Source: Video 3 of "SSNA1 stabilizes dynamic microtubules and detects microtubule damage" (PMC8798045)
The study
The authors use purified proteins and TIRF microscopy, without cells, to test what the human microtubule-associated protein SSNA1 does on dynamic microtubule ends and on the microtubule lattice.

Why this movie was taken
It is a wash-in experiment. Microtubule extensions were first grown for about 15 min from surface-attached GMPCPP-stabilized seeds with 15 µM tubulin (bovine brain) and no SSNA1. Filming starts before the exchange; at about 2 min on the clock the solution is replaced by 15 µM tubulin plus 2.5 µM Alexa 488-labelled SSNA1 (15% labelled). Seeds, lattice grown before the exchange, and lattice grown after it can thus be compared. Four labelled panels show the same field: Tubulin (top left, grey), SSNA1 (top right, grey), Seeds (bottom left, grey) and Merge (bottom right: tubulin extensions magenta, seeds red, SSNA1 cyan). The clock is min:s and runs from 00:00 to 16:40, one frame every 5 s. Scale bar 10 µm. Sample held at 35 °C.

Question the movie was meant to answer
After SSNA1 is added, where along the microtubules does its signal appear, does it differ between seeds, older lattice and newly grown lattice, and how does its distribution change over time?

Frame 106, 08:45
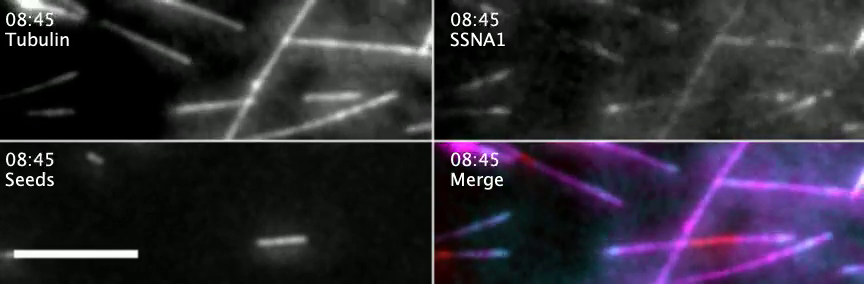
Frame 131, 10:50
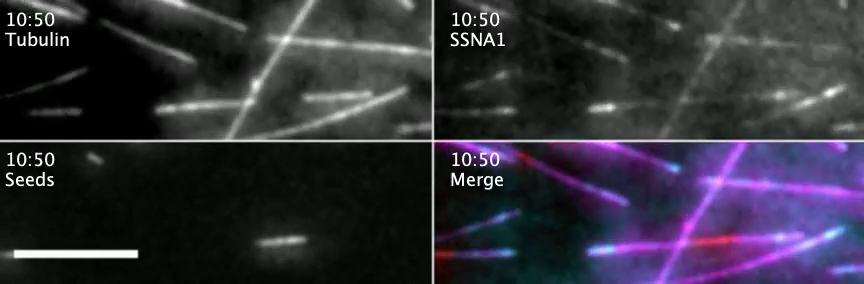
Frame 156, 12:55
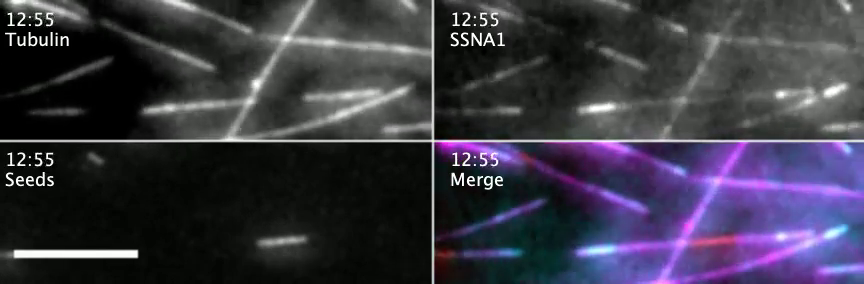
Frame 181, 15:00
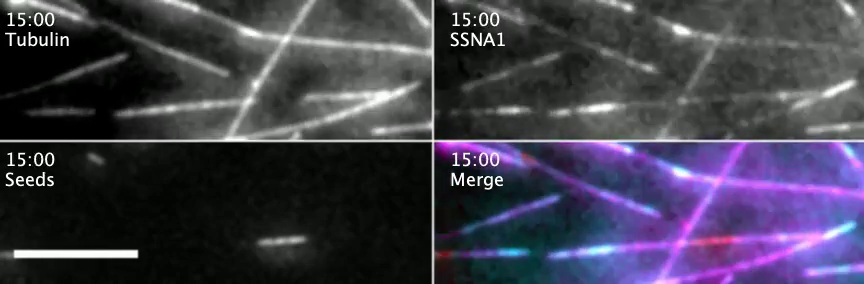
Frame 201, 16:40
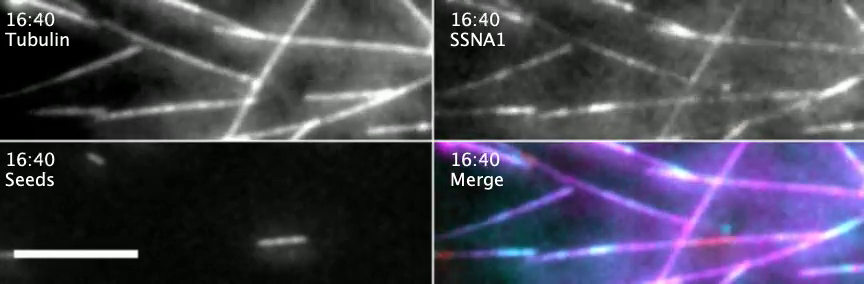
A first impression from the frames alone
SSNA1 builds separate dashes with dim gaps instead of one continuous coat. Seen: by about 14:20 a second patch appears near the advancing central tip with a dim gap behind it. At 15:00 the two neighbouring extensions carry a row of dashes a few micrometres long or shorter, and the older dash stays put. Inference: rare nucleation followed by local cooperative assembly. Gaps could be lattice that grew too fast to nucleate, lattice between defects, or lattice starved by local SSNA1 capture.

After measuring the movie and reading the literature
SSNA1 marks growing microtubules in separate dashes
On one clearly resolved microtubule end, SSNA1 forms two bright stretches laid down as the end grows, separated by a dimmer but not empty piece, much like the authors' own 'stretches' that form at ends and can resolve; why the gap forms is not shown.

The tests that could show why gaps form either cannot be run here (single-molecule imaging, an assembly mutant, electron microscopy) or came out against the simple account. On the central microtubule both dashes followed slow growth, but across seven measurable ends only 3 of 8 stretch starts did, and SSNA1 rose after only 4 of 14 slow phases. Slow growth is therefore not shown to trigger stretches.

What is seen is narrower. Of the two extensions the reader named, one has a secure dash-gap-dash. On the central extension the main dash reads 139, the gap 49 and the second patch 111; patch and gap are each about 1 µm. The gap is dimmer but not bare, since lattice grown before SSNA1 arrived reads 28. Tubulin is equal in gap and patch, which excludes the microtubule lifting from the TIRF field. The older dash holds its place and the gap does not fill by the end, though the second patch fades slightly. On the edge extension only one lengthening tip patch stands out; smaller bumps do not exceed background variation, and one lies beside the seed.

On the central end SSNA1 and tubulin reach half their final level within a few frames of each other at most positions, so 2 of 2 dashes were laid down at the growing tip. The reader's gap explanations remain untested or weak: fast growth does not fit this gap, capture-starvation is unlikely with micromolar protein in solution (inference), and rare nucleation with cooperative assembly stays possible.

In Video 2, 4 of 4 chosen microtubules keep their patch pattern from 40 to 59 min (r 0.92-0.97). Some of those patches brighten behind the tip, so late loading probably also occurs. The contrast movies are mixed: one of two spastin-damaged microtubules shows SSNA1 opposite to tubulin (-0.84), the other barely (-0.21), and the undamaged coat is smoother by CV (0.12-0.17 against 0.29) yet one of three lines dips to 0.38 of its peak.

The source paper reports that stretches start at growing ends, extend only with growth, and can resolve so that the end grows on, and shows one resolving; Fig 3A is this same field. A resolved stretch followed by another gives this picture. CSPP1 forms similar confined zones. What is left is the unmeasured restart of a second stretch and the gap length, from one well-tested end. I score it as essentially in the source paper.

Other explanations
1. Growth speed sets dashes and gaps: about 10% for a general rule in either direction. 'Gap grew too fast' does not fit the central end, where the gap formed around the slowest phase (0.16 µm/min) and patch 2 at about 1.3, but on two other ends slow phases are followed by no rise and correlations with preceding speed run from -0.67 to +0.59 over 7 ends. One per-end correlation with following speed is strong and negative (right, -0.91). 2. Local starvation by SSNA1 capture: under 5%; 2.5 µM in solution (inference), and the main dash stays constant while patch 2 forms. 3. TIRF lift or focus: under 3% for the central gap (equal tubulin); possible for edge beads. 4. Rare nucleation followed by cooperative assembly, with no special lattice: about 30%, not separable here from an end-structure trigger. Needs single-molecule imaging and an assembly mutant, which cannot be run. 5. Late loading at lattice defects: unlikely for the central dashes (SSNA1 rises with tubulin), but probable for some Video 2 patches.

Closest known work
Nearest: PMC8798045 (opened, source): same protein, end-initiated stretches, resolving. Left as new: only that one end can carry a second stretch after a gap, with lengths. PMC9948759 (opened, CSPP1): confined binding zones always initiated near the growing end, triggered by perturbed growth and linked to pausing then growth; a different, luminal protein, and that trigger is not shown for SSNA1 here. PMC12350680 (opened, passages): C. elegans SSNA-1 self-assembly, binding without long fibrils; no patch dynamics in the passages read. Rai et al. 2020 on taxanes: known only through the papers above; not found, not opened. PMC11722292 and PMC7280784: listed, not opened.

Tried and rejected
Slow growth triggers stretches: looked true on the central end, failed over 7 ends (this coarser tracker missed the central stall at 159-171, one end was too short to use, and thresholds are mine). Central per-position correlations were weak (rho -0.22 with speed, 0.34 with residence; non-independent, p not used). Edge-extension dashes: not above background. TIRF lift: rejected for the central gap. 'Undamaged GMPCPP is smooth' is only relative: CV 0.12-0.17 against 0.29 here, but the top microtubule's min/max is 0.38 against 0.33 here, and the old lattice here has CV 0.17. Tubulin brightening under Video 2 patches (r 0.76-0.85): bundling or bleed-through not excluded. Frames after about 188 at the central tip not used, as it meets the edge microtubule.

